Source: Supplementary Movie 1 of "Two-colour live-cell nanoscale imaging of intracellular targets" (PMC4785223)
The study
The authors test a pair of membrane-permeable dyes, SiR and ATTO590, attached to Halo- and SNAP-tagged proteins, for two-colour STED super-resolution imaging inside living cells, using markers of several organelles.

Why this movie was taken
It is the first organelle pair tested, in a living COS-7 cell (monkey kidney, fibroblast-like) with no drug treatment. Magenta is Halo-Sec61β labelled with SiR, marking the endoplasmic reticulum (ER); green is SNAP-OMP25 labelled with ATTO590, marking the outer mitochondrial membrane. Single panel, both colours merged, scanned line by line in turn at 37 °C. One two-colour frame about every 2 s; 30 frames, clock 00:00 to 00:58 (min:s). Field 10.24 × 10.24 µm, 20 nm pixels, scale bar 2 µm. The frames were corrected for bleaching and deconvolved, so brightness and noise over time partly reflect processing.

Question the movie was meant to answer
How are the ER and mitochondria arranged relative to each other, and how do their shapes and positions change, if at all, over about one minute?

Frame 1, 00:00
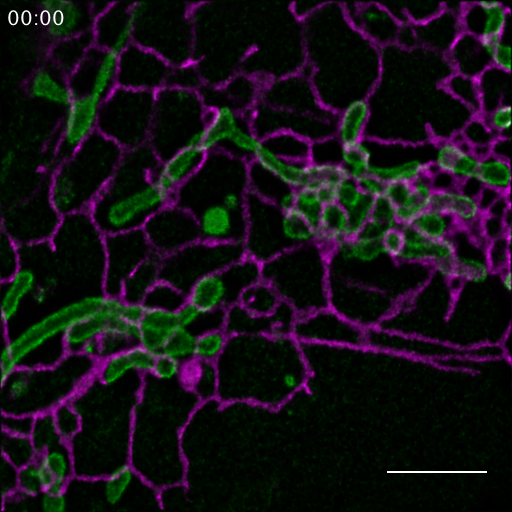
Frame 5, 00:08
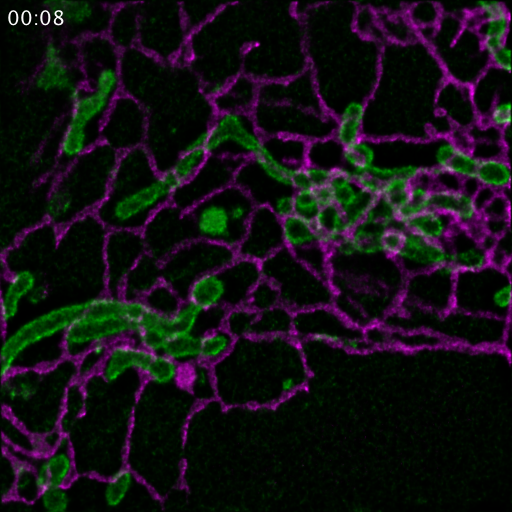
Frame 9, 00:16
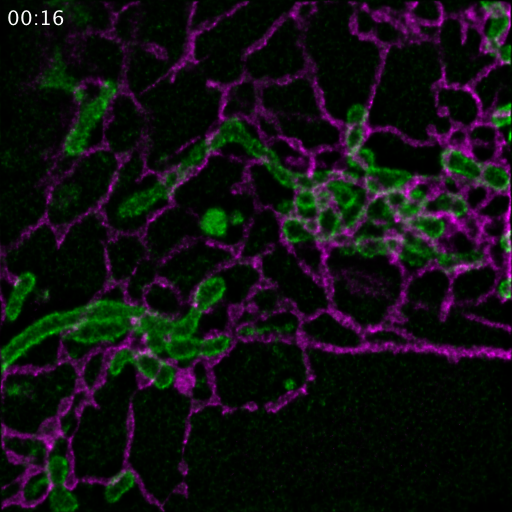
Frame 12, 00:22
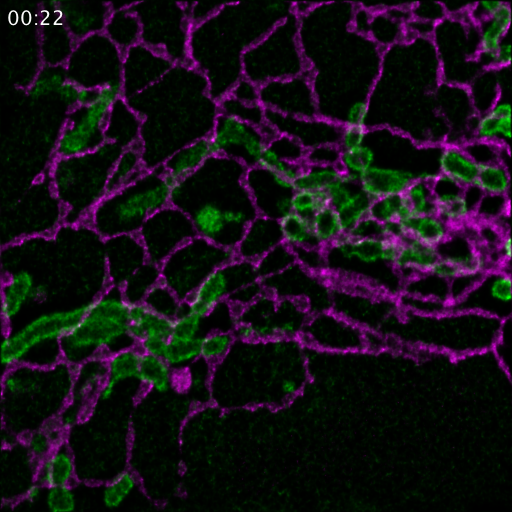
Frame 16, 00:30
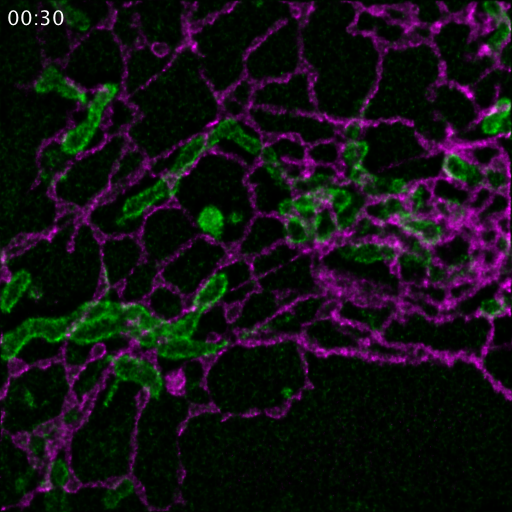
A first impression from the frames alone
A brief ER branch appears on the path just used by a fast OMP25 structure. Seen: the slender OMP25 structure lies in the ER-free corner at 00:04. At 00:06 it has reached the ER margin, and an ER branch of about 1.2 µm, absent one frame before, runs back into the corner from about that point. By 00:08 the structure has moved on and the branch is gone. Established: ER tubules can hitchhike on moving organelles or slide along shared microtubules. Inference: the notes treat these as two events, but their shared place and frame suggest the carrier briefly dragged or met an ER tubule, or both used one track. The free end points away from the carrier, so simple tip-pulling does not fit well, and chance is possible with one case.

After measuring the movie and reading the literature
Brief ER branch near a fast OMP25 carrier
In one event in one cell, a 1.4-µm ER tubule poked out for a single 2-second frame where a fast OMP25-labelled structure was passing; the same spot also put out brief ER branches in two frames without that structure, so it is not needed to make them, though one event cannot show what caused this branch.

What cannot be settled comes first: there is one carrier passage with one branch, in one cell. Cause needs many passages, labelled microtubules and faster imaging, none available here.

The reader saw something real. At 00:06 a straight ER tubule about 1.4 µm long reaches from the paired margin tubules into the ER-free corner. ER signal along its axis is 63 in that frame and below 1 on either side, and it is the longest one-frame ER segment a search found in the movie. The slender OMP25 structure, about 0.96 µm long and moving inward at 0.6-0.7 µm/s, lies across its base; 71% of its rear overlaps ER in projection.

The same margin makes branches without it. At 00:00, before the structure is visible, a free-ended branch about 1 µm long already lies close to its later position. At 00:26 a dim one-frame streak appears within 3 px of the 00:06 axis, with no green structure there; the same detector fired once, weakly, in 160 control boxes. So 2 of 3 brief branches had no carrier in view, and the carrier is not required. In time alone, one of three falling in the carrier's three-frame window has P=0.28.

Space tells a less simple story. Compared with 3,000 random placements matched for distance from the margin, ER at 00:06 lies unusually close to where the carrier had just been (P=0.019), and so did ER in the first two frames (P=0.036). Over all carrier-free frames up to 00:46 the excess is not significant (P=0.19). These are post hoc, uncorrected and from one carrier. They favour a shared or neighbouring track, or contact, over pure chance, without proving any. Carrier and branch also cross at about 20 degrees.

The branch points outward while the carrier moves inward, which does not fit simple pulling. An ER-channel spot at the carrier's leading tip at 00:04 is not bleed-through and leaves brief contact possible. Focus change or swinging of the earlier branch also remain possible.

The paper does not describe the event in the parts examined: text, Fig. 1, supplementary passages and Supplementary Fig. 4. The nearest published result, mitochondria hitchhiking on ER tubules, is sustained movement together, not seen here; ER sliding on microtubules is established.

Verdict: a real branch, most likely ordinary ER dynamics at an active margin, possibly on a track shared with the carrier. Causation by the carrier is untested.

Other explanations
1. The carrier met or briefly dragged ER, about 14%. For: 1 of 1 passages has a branch in the same frame; projected overlap; ER spot on the leading tip in frame 3; frame-4 proximity P=0.019. Against: free end trails outward behind an inward-moving carrier; 2 of 3 brief branches occur without it; none follows it in frame 5. Side pull and recoil between frames cannot be excluded at 2 s.
2. Swing-out of the frame-1 branch, hidden against the bundle in frames 2-3, about 12%. For: bases about 20 px apart, similar length. Against: ER signal in columns 425-460 goes 1246, 1914, 1182 in frames 3-5 while the bundle is not depleted (1198, 1268, 1160). Weak: processed data, and control columns also vary by 10% or more.
3. Tubule entering the focal plane rather than growing, about 7%. For: dim, broad frame-14 streak. Against: frame-4 branch sharp along its length and joined to the margin. If true, the extension speed is invalid.
4. Scan, crosstalk or processing artefact, about 2%. Against: sharp, absent in neighbouring frames; ATTO590 crosstalk 1.0% and SiR 0.4% in fixed cells; branch spans about 45 of 512 lines, about 0.18 s (inference).

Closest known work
Nearest opened: PMC11318672: mitochondria co-move with tubular ER on microtubules ('hitchhiking', catch-release-recatch), blocked by nocodazole. Same: ER and mitochondrial outer membrane in microtubule-dependent motion. Differs: sustained same-direction co-movement, counted over cells, 9-10 s sampling; here one event, opposite directions, no co-movement. Left as new: only the single timing and place coincidence, with no shown cause.
PMC7090928 (opened): ER tubules extend along pre-existing microtubules by sliding, the major ER motility in cultured cells, and by growing or shrinking tip attachment; cites Friedman 2010. Same: extending and retracting free-ended tubules. Differs: reconstitution, no carrier.
PMC7478960 (opened): KIF5B-driven thin mitochondrial tubules in COS-7 starting at ER contacts. Differs: tubules attached to mitochondria, no trailing ER branch.
PMC8732269 (word search only, no match; abstract): ER proteins prefer certain microtubule modifications.
PMC2922647 (id tried from memory for Friedman 2010) was unavailable and its content was not checked.

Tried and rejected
Exact shared path: rejected, 20 deg crossing, half of carrier pixels within 0.1 µm. Branches only during carrier passage: rejected, frames 1 and 14; frame-14 streak checked against 160 control boxes, 1 small hit. Persistent ER corridor at the carrier position: not shown, P=0.19 over carrier-free frames, although P=0.036 for frames 1-2. Pure spatial chance: disfavoured, P=0.019, post hoc, several frame sets tested without correction. Bleed-through as source of the tip spot: rejected. Drift or duplicated frames: rejected. Unzipping from the bundle: not favoured. s7/s8 as rate control: limited, no carrier marker, 22 °C, hits not individually confirmed.

